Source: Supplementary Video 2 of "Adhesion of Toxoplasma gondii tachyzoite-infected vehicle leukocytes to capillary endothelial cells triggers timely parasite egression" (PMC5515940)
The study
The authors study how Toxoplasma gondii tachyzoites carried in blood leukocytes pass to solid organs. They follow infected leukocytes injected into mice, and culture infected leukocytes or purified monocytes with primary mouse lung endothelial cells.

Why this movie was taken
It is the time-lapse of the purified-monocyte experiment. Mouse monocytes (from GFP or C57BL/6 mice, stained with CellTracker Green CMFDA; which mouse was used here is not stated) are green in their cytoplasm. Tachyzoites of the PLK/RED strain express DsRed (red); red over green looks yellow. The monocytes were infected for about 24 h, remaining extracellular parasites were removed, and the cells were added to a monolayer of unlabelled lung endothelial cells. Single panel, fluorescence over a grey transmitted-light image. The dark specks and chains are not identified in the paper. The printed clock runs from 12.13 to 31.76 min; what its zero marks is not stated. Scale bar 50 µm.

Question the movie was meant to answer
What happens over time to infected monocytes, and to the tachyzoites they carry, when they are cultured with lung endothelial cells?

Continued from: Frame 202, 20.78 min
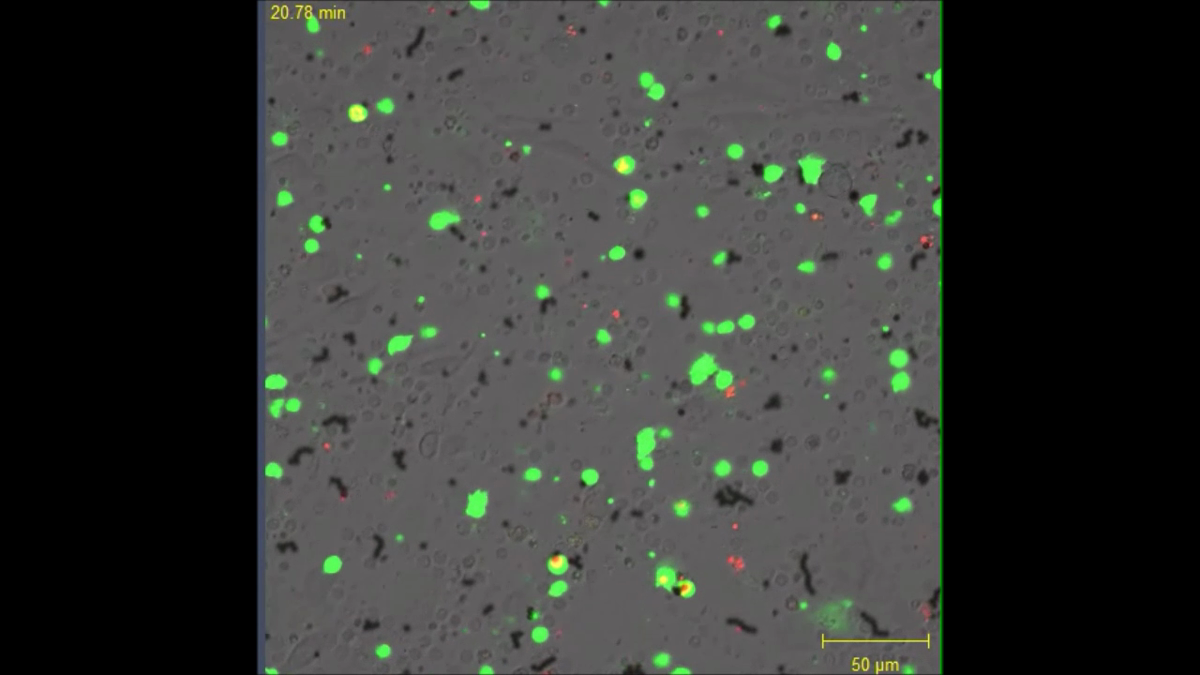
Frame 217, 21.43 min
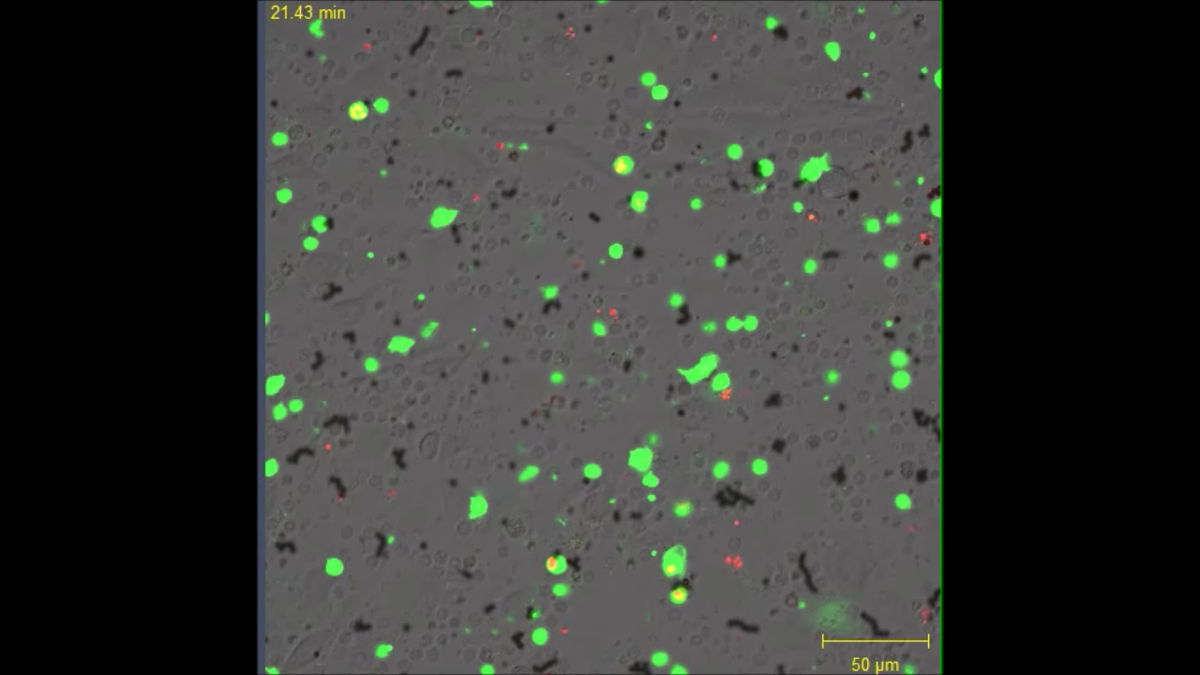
The crawling carrier leaves the infected neighbour it had just met and takes its parasites along, so contact neither stopped migration nor led to visible transfer. Its body turns away and advances about 8 µm in 0.65 min, while the DsRed cargo follows at the rear, restoring the polarity I thought was weakening. The hazy edge I noted earlier grows into a broad, faintly labelled lobe at the front. This is probably a thin ruffle or a bleb holding little cytoplasm, although early membrane damage is possible. An uninfected monocyte forms a similar pale dome, then fills it within seconds, which favours normal protrusion over parasite-driven leakage. The two carriers part, touch again briefly at about 21.2 min, then separate by 4 to 5 µm, so any adhesion between them did not hold; the neighbour has shifted about 5 µm to lie behind the crawler.

That uninfected cell later stretches out a pointed projection. In a round carrier, the DsRed moves from one side to another and bulges at the edge, while the label persists; the cell or vacuole has probably rotated, and egress is not evident. The exposed DsRed group remains compact.

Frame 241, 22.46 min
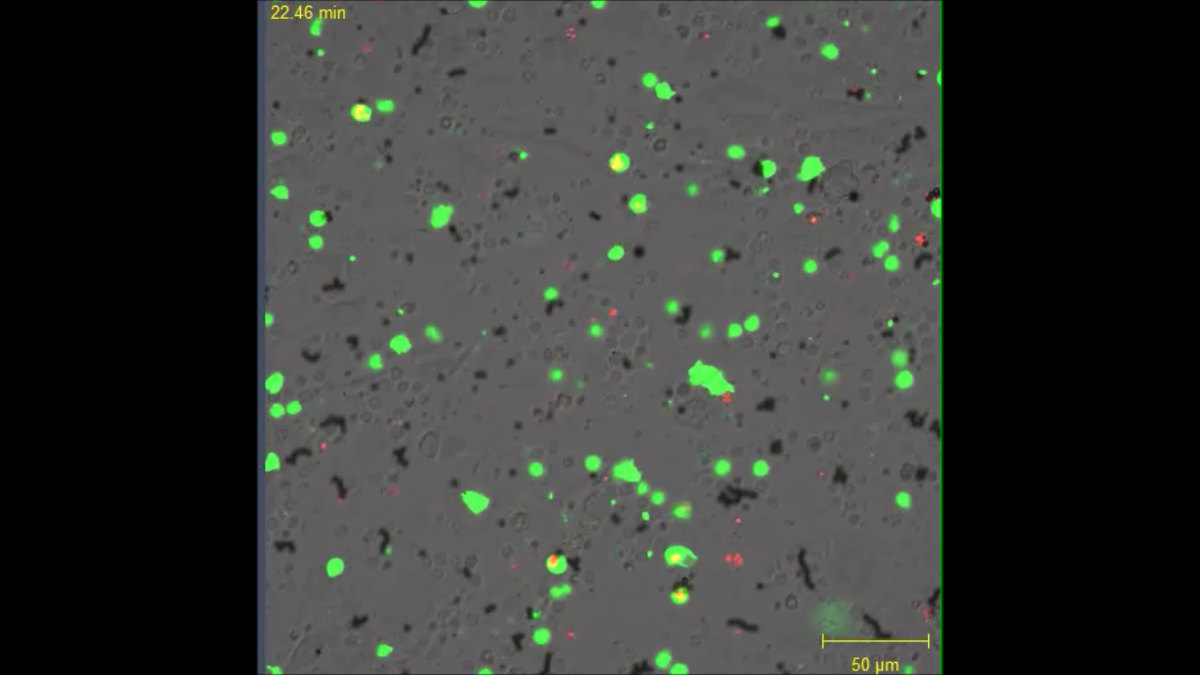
The crawling carrier fills its pale front lobe with cytoplasm, which settles last interval's doubt: this was a living protrusion, probably a thin ruffle or bleb, and not a leaking membrane. The lobe is still partly pale for the first 25 to 30 s, then becomes uniformly bright by about 40 s, and a ruptured cell could not regain its dye. The monocyte then flattens and points a new tip sideways with another paler patch behind it, while its DsRed stays at the opposite pole. Its body has moved only about 3 µm, so it has probably spent this interval reorienting its actin front.

The lobed monocyte and its elongated neighbour both become spiky and press together until no boundary is visible. Adhesion or overlap is likelier than fusion. DsRed beside them stays outside. Another uninfected monocyte crawls about 8 µm and trails small round labelled bodies.

Other clear carriers keep label and cargo, and the exposed DsRed group remains compact: no new rupture or transfer.

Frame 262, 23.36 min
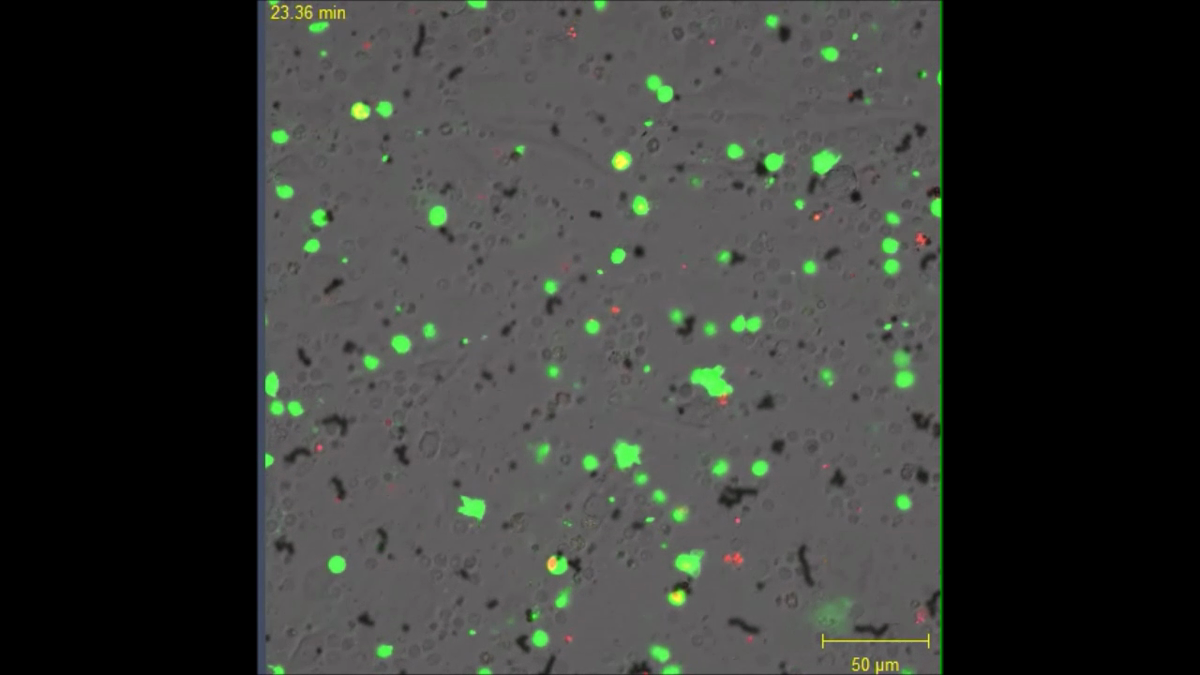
The crawling carrier resumes net movement by replacing its front rather than extending the old one. It retracts its pointed tip and becomes compact within about 15 s, then grows new points and ends with a broad, pale lobe on the side away from its DsRed cargo. Its body shifts only about 5 µm in 0.9 min, so much of its actin activity probably goes into choosing a direction. The cargo stays inside but overlaps more with cytoplasm, and the lobe resembles the earlier one that refilled, so leakage is unlikely.

Uninfected monocytes also switch fronts: one wedge becomes multi-pointed, and another advances about 8 µm, leaving behind the small labelled bodies I described as trailing it; they are probably separate cells or fragments. A round, DsRed-negative cell turns dim and patchy. It may be spreading, blebbing or defocusing.

In the round carrier, the bulging DsRed shifts along the edge without loss of label. The exposed group remains compact, with no clear egress or transfer.

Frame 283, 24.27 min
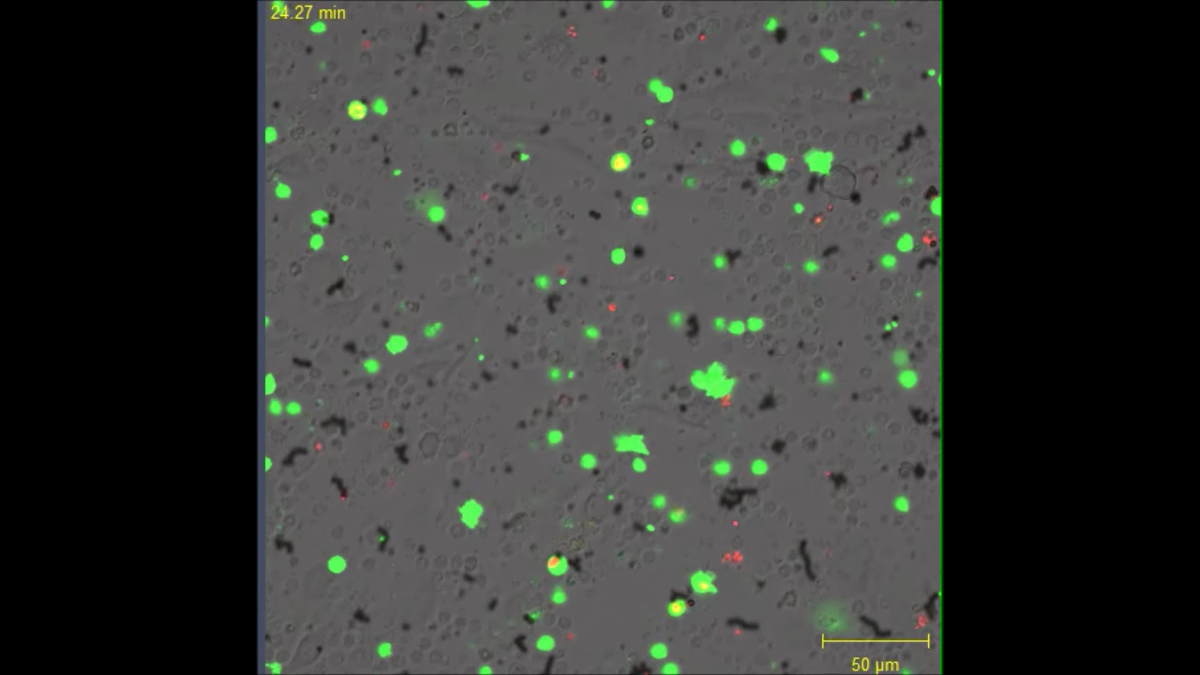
The crawling carrier speeds up again, carrying its parasites about 12 µm in 0.9 min, but it does not advance into the pale lobe it had just made. That lobe gives way to several sharp points, the cell narrows into a wedge, and the body then travels to the side and becomes compact. This suggests competing actin fronts, some withdrawn before they gain useful traction. DsRed stays inside but now lies near the middle and lower edge rather than clearly trailing, so a rear position for cargo is common but not fixed. The infected neighbour shifts about 5 µm, without visible transfer.

Among uninfected monocytes, a dim, ragged cell becomes compact and sharp while moving about 9 µm, another warning against reading dimness as rupture. One round monocyte looks smaller as diffuse label appears beside it: perhaps a bleb or leak, or an out-of-focus neighbour.

The round carrier's bulging DsRed still has not left, and the exposed group remains compact.

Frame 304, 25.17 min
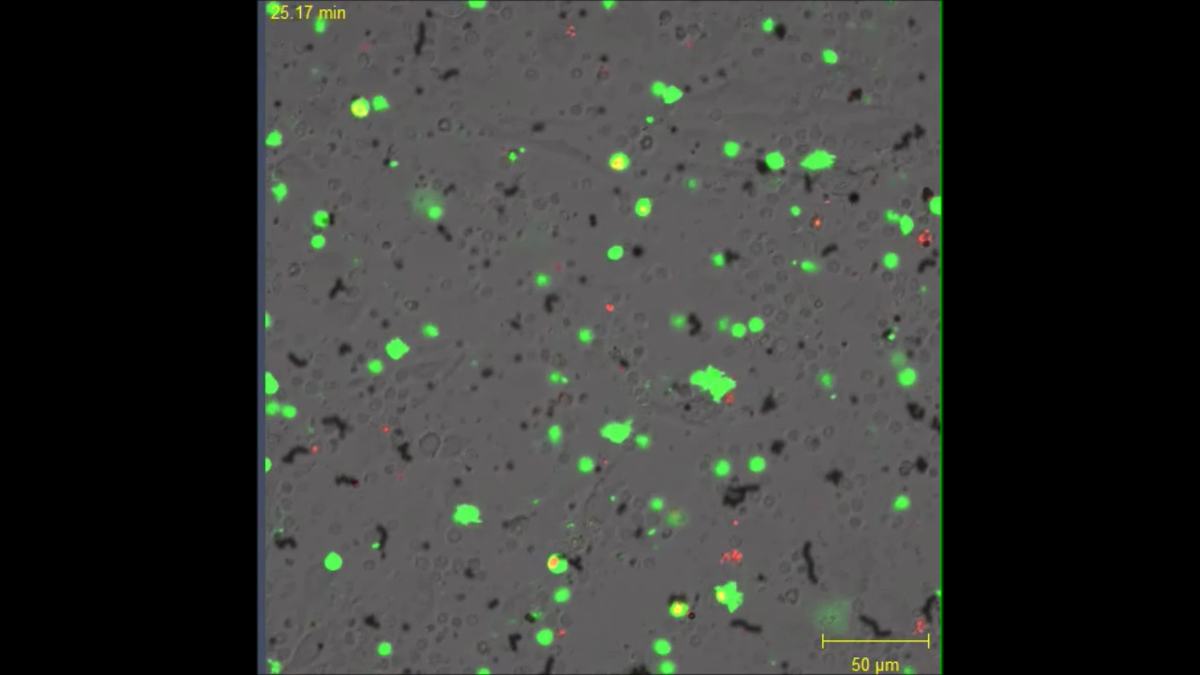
The crawling carrier moves well away from its infected neighbour and restores polarity, travelling about 14 µm in 0.9 min while the neighbour barely moves. It first draws into a wedge, then opens a broad, multi-pointed front away from the neighbour in the last 25 s. Its DsRed shifts from the middle to the rear edge and stays inside. The two cells were already about 7 µm apart at the start and end about 13 µm apart, so this is fresh directed migration rather than release from contact. Carrying parasites still does not prevent fast amoeboid movement.

Another infected monocyte, already blurred, fades further. Its cytoplasmic label thins over about 50 s to a haze with faint DsRed, while a close neighbour stays brighter. The loss is slower than in the earlier ruptures, and its DsRed has been blurring for several minutes, so drift out of focus is likelier than leakage.

An uninfected monocyte rounds up and advances about 9 µm, and another stretches into a spindle, so this motility is not confined to carriers. The exposed DsRed group lengthens slightly, from about 10 to 12 µm, as one edge draws out into a short strand, but no parasite has visibly left it.

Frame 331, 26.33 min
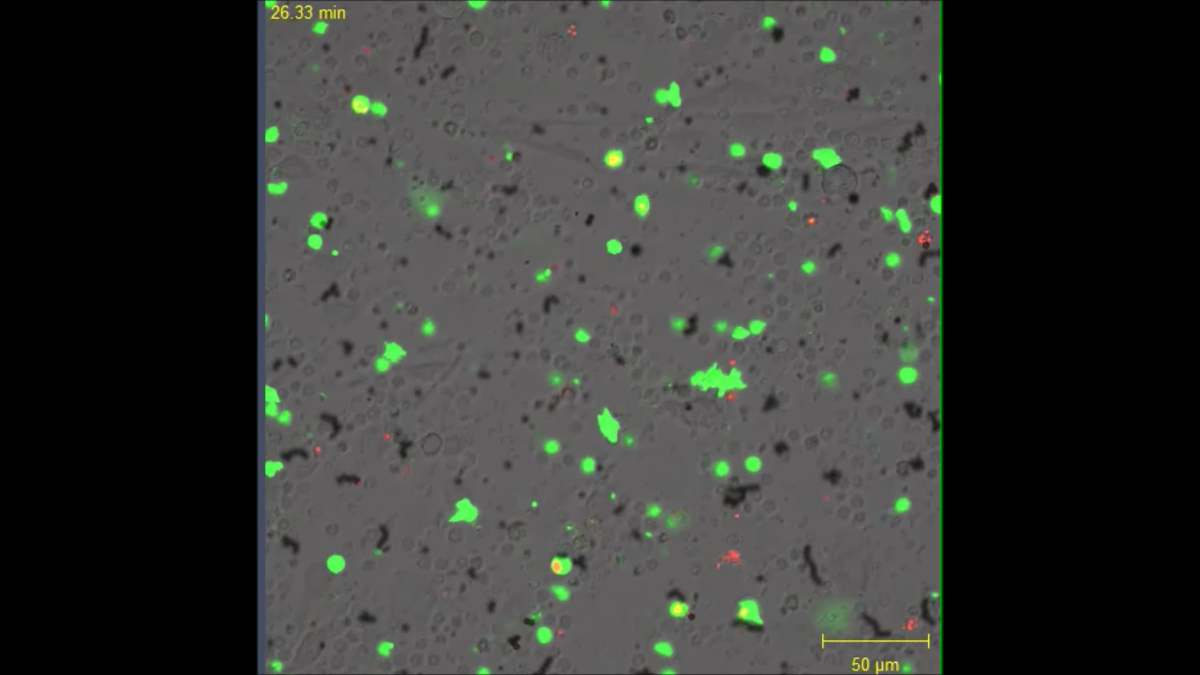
The crawling carrier keeps its direction and hauls its parasites another 12 µm or so in 1.2 min, leaving the infected neighbour well behind. Its multi-pointed front gives way to a boxy and then wedge-like outline, with the DsRed inside on the trailing side. The label stays bright, so cargo-laden migration continues without membrane failure.

The exposed parasite group left by a ruptured monocyte is loosening a little. In the last 15 s a small DsRed body at the end of the short strand comes apart from it, about 7 to 8 µm from the centre of the group but only 1 to 2 µm from its margin. This is the first hint of dispersal, but it could be passive; no gliding or invasion is evident.

In the uninfected cluster, the cells extend a thin projection of roughly 10 µm, withdraw it within about 30 s and become jagged. A second DsRed body appears at their margin, perhaps uncovered by retraction.

The blurred infected monocyte keeps its haze instead of emptying, which weakens the leakage reading.

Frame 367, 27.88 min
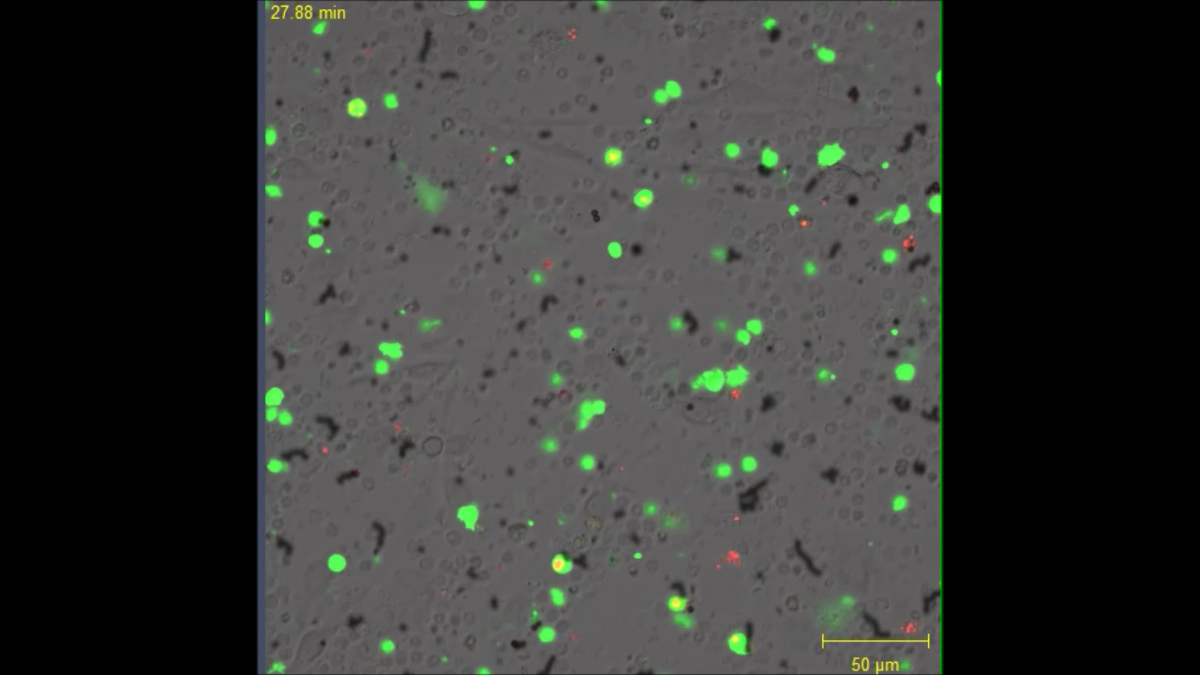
The crawling carrier continues migrating with its parasites, covering about 16 µm in 1.5 min, and becomes compact on the way. It first spreads several points and a broad front, then withdraws them and ends as a nearly round, bright cell. Its DsRed remains inside on the trailing side, so rounding probably reflects a pause in protrusion rather than membrane failure.

The infected neighbour it left hardly moves, but an uninfected monocyte travels a similar distance and comes to touch it. Its label looks softer on arrival, probably from thinning or focus; each keeps its signal, with no visible parasite transfer.

The uninfected cluster draws its points in and resolves into two adjoining bodies, which supports adhesion rather than fusion. Another spiky monocyte rounds up, meets a small neighbour and becomes lobed.

The exposed DsRed group keeps its one small outlier without spreading, weakening the earlier hint of dispersal. A second exposed group shifts about 6 µm as a unit, much slower than gliding tachyzoites and probably passive.

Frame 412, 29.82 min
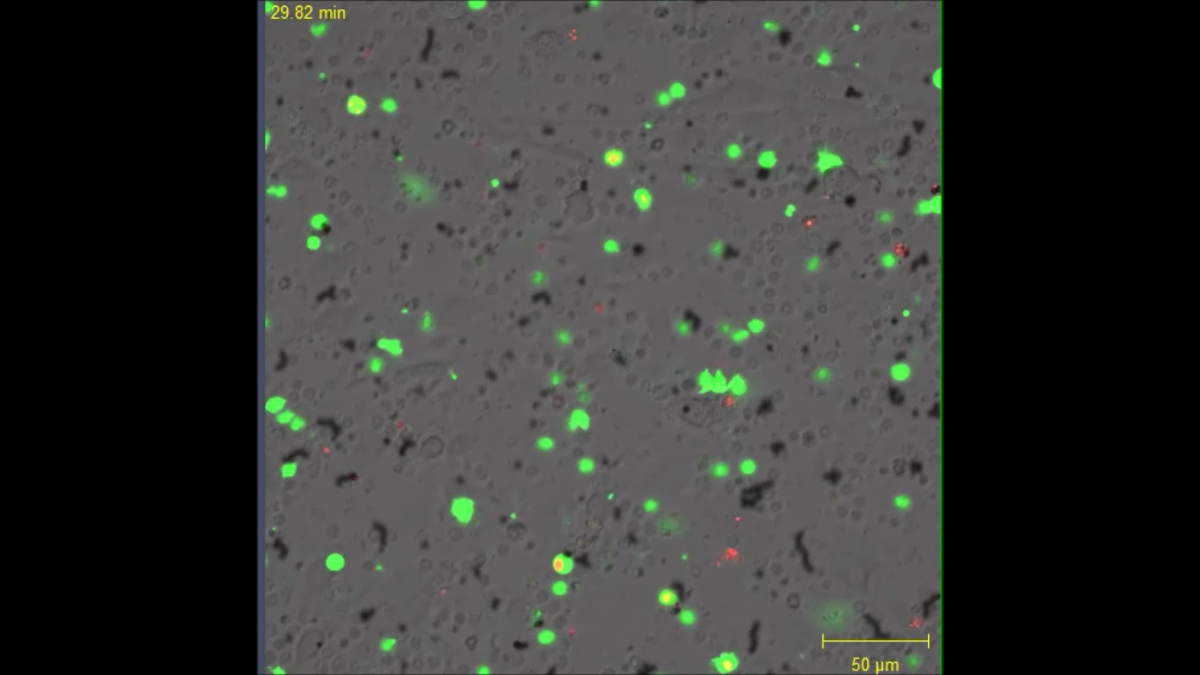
The crawling carrier pauses, then moves off again, so the rounding I saw last was a rest between bouts of migration and not failing membrane. For about 1.3 min it pushes lobes and points out with little net travel, then shifts roughly 10 µm in the last 40 s. Its label stays bright and the DsRed remains inside, now nearer the middle than the rear. The parasites may be repositioned as the actin front switches.

The infected neighbour separates from the uninfected monocyte that had touched it, shifting about 5 µm, and that monocyte regains a sharp, round form with no visible DsRed. This contact also ends without visible transfer. Another round carrier becomes oval while keeping its cargo.

The spiky uninfected monocyte leaves its small round neighbour, which fades to haze over about a minute. With no DsRed, this could be defocus or leakage unrelated to parasites.

The exposed DsRed group remains compact; another shifts about 6 µm as a unit, still without dispersal.

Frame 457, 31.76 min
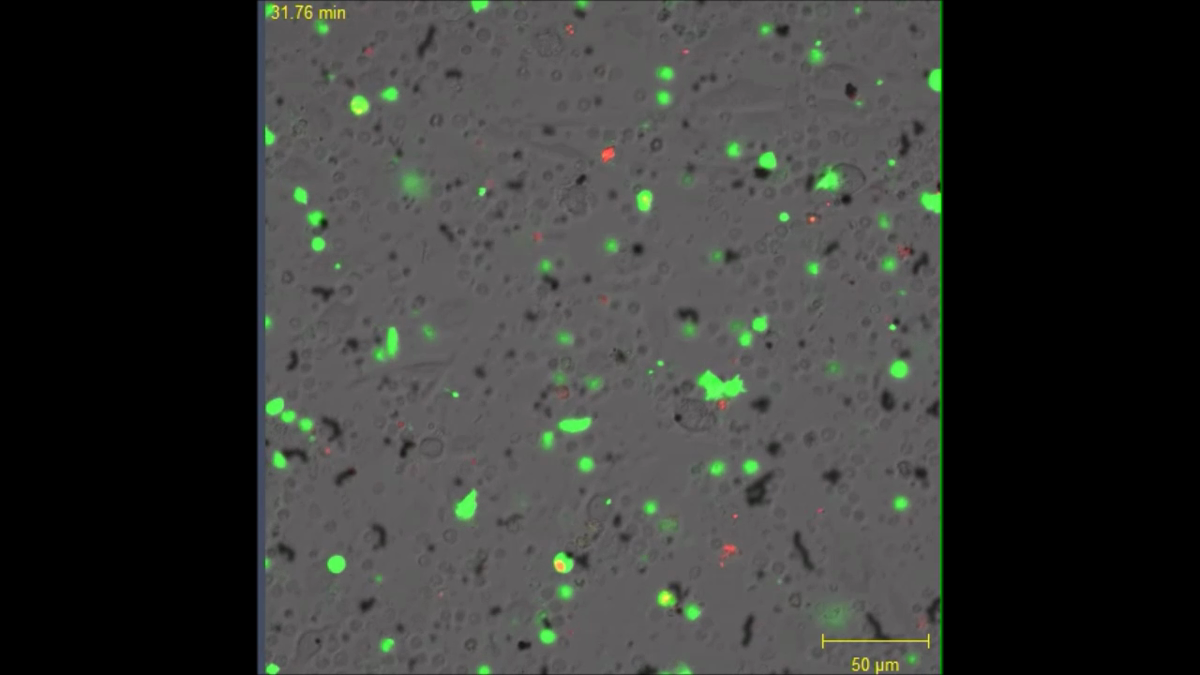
A third infected monocyte loses its cytoplasm and leaves its parasites exposed. Its label is bright at 30.08 min, mostly gone by 30.46 and absent by 30.72, while its DsRed stays sharp, so a burst membrane fits better than defocus or bleaching. The parasites remain a lobed, compact group for the last minute, shifting only about 4 µm. Three carriers have now emptied this way, each within about 40 s, and no full-sized uninfected monocyte was seen to do so, although they are far more numerous. Parasite-driven lysis is therefore more likely, though host death caused by infection remains possible, and no invasion of endothelium is visible. The first exposed group dims and blurs without spreading, probably through focus.

The crawling carrier, already at the field's edge, disappears between 30.08 and 30.46 min. Its DsRed goes too, so it probably migrated out of view. Other clear carriers stay intact.

In the uninfected cluster, the cells briefly part, one rounding up, then press together again, confirming adhesion rather than fusion. Another uninfected monocyte stretches from lobed to elongated.

Over the movie, some carriers transport parasites while others rupture and expose them; transfer to another cell was never seen.

